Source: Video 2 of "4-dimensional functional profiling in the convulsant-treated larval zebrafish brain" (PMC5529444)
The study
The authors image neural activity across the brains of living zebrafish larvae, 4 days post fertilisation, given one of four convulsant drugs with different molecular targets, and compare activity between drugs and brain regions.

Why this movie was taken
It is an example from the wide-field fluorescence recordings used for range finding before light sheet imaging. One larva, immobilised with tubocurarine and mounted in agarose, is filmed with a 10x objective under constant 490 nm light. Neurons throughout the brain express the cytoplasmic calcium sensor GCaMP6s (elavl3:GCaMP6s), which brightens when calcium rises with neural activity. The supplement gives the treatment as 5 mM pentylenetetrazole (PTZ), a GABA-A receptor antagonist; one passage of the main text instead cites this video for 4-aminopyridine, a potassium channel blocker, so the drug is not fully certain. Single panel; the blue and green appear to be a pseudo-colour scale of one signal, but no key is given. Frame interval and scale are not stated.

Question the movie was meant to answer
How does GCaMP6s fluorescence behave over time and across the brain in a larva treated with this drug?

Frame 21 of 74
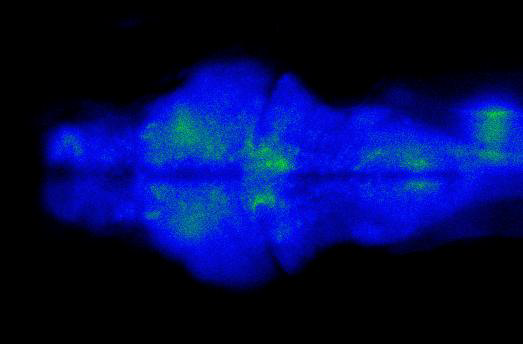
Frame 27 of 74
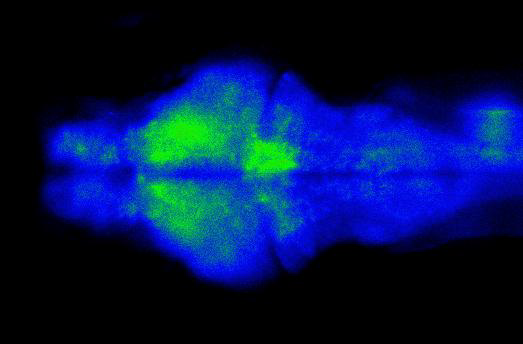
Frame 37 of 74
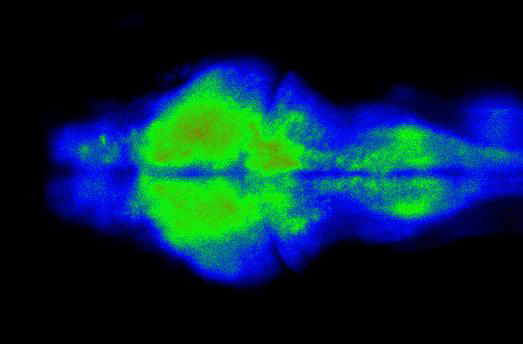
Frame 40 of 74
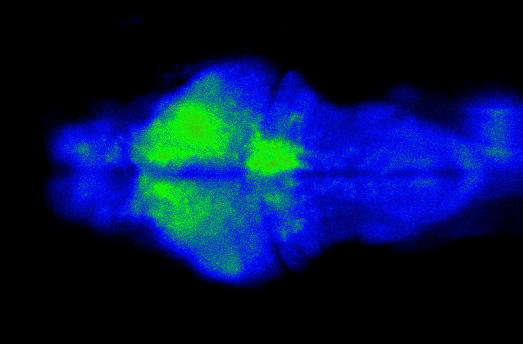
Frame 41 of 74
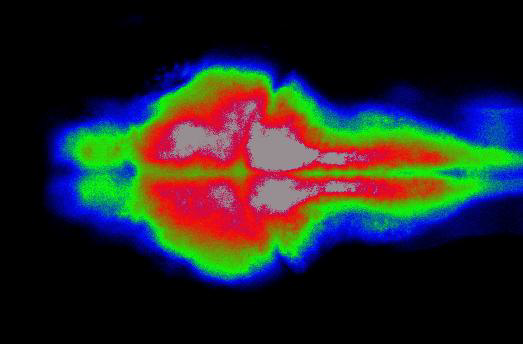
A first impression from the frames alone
A coordinated change of brain mode precedes the first widespread discharges: hindbrain bouts stop as a sustained rostral tectal state switches on. Seen: up to about frame 21 the tecta, forebrain and paired medial hindbrain patches rise and fall together (7, 11, 17, and 20 in my notes). From 26 to 36 the hindbrain patches are nearly silent in every frame shown. Meanwhile both tecta hold raised signal concentrated in their rostral halves, the stronger-side junction cluster intensifies and the weaker-side junction focus almost disappears. This is more than rising excitability, because one circuit is lost as another is gained. Established: untreated larvae co-activate tectum and hindbrain around swim commands. Inference: the convulsant may first suppress or uncouple swim-like bouts, and a pre-seizure midbrain state may mark the coming generalisation. A change of focus at the same time is a serious alternative.

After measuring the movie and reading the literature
Midbrain brightens, hindbrain quiet before drug-induced seizures
In one young zebrafish given a seizure-causing drug, the midbrain brightened steadily and the hindbrain showed no clear bursts for 16 frames (about a quarter of an hour) before brain-wide discharges began, but equally long quiet stretches of the hindbrain occurred in all three other fish filmed, so the drug may not be the cause.

What could not be tested comes first. There is no second PTZ larva, no motor-nerve recording and no depth information, so neither repetition nor swim-command identity can be checked. One decisive control also went against the claim. With the same threshold, all three other larvae, including the untreated one, have a 15-16-frame stretch without a hindbrain event. The quiet period is therefore not unusual in length.

What is seen: early on, this larva shows brief bursts shared by tectum, forebrain and paired medial hindbrain patches at frames 6-7, 11, 14, 17 and 20. Between 21 and 36, 0 of 16 frames pass the threshold, against 6 of 20 before; the discharges at 37, 41 and 46 are caught. With a lower threshold, weak events at 24 and 27 count. Meanwhile tectum brightens as a ramp over about frames 18-33, caudally as well as rostrally. The weaker junction focus loses contrast but does not darken overall. Frame-to-frame changes in tectum and hindbrain still correlate at 0.59. So the broad description holds, while 'switch', 'rostral' and 'uncoupled' are overstated.

The useful new fact is timing. Supplementary Fig. 4A appears to plot this same larva: the image matches, and five held-out spikes fall within about 1.3 frames of the movie's dips. That gives about one frame per minute and PTZ near frame 16. Frames 1-15 are drug-free baseline, and the reported change is the latent period. The denser hindbrain trace is nearly flat there too.

Imaging was not perfectly stable. A trunk patch dims across the same frames, and sharpness and hindbrain brightness shift slightly together at frames 27-28. The event-free run begins earlier, but drift may contribute to the baseline fall.

Tectal brightening also occurs in the untreated larva and, before drug, in the strychnine larva, with hindbrain rising alongside. In this larva tectum stayed flat for 15 frames and rose only after PTZ, which favours a drug effect here.

A tectum-first preictal rise without brainstem gain is already reported (PMC6707163), and published preictal midbrain-hindbrain correlation goes up, not down (PMC9139036). Only the possible loss of hindbrain bouts is left as new, in one larva and more likely chance or drift than drug. The authors plot the traces but do not discuss this interval in the text read. Their other PTZ larvae (at least four per compound) could decide it by counting small hindbrain events before and after drug.

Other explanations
(1) An ordinary gap in sparse, clustered bouts coinciding with a tectal ramp: about 45%. For: 15-16-frame gaps in 3 of 3 other larvae, one untreated; only six event frames before the gap; weak events at 24 and 27. Against: in this larva bouts were frequent for 20 frames, and the gap begins soon after drug. (2) Slow depth or focus change as main cause: about 20%. For: trunk patch dimming, small joint step at frames 27-28, drift, changing tectal edge. Against: the gap begins at 21, hindbrain edges stay sharp, large hindbrain discharges appear at 37 and 41. It may explain the hindbrain baseline fall and fading weaker-side focus. (3) Tectal rise from illumination or mounting: about 20-25% for the ramp. For: it occurs without drug in the untreated larva and before drug in the strychnine larva. Against: here tectum is flat for 15 frames and ramps only after PTZ. (4) Rising excitability alone: explains the tectum; with (1) it explains everything. (5) Display scaling or bleaching: about 5%, as regions change in opposite directions.

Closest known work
PMC6707163 (Diaz Verdugo 2019; opened, passages read) is nearest: before generalised PTZ seizures the share of active neurons rises in optic tectum and cerebellum, not telencephalon, thalamus or brainstem, and activity per active neuron rises only in tectum. Same: tectum-first preictal rise without brainstem gain. Differs: brainstem silence is not reported in the passages read, tectum-brainstem correlation RISES, and PTZ is 20 mM. Left as new: only the possible pause of hindbrain bouts. PMC9139036 (opened, passages): preictal regime with more frequent peaks and raised midbrain-hindbrain correlation, opposite in sign. PMC5465210 (opened, passages): wide-field GCaMP6s at 4 dpf, PTZ effect develops over about ten minutes; control tectum, cerebellum and medulla peaks accompany tail movement. PMC6424556 (opened, passages): front-to-back spread once seizures occur. PMC6124808 (not opened): connectivity modelling under PTZ.

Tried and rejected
Step change-points: a ramp fits tectum better; neither model explains hindbrain well. One-frame-per-minute sampling accident: disfavoured by the denser published trace, read only by eye. Large abrupt refocusing: not seen, but a small joint step at frames 27-28 stays unexplained. Absolute silencing of the weaker-side junction: rejected, only core contrast falls. Complete uncoupling: rejected, frame-difference r 0.59. Gap length unique to PTZ: rejected, 15-16-frame gaps in 3 of 3 other larvae.

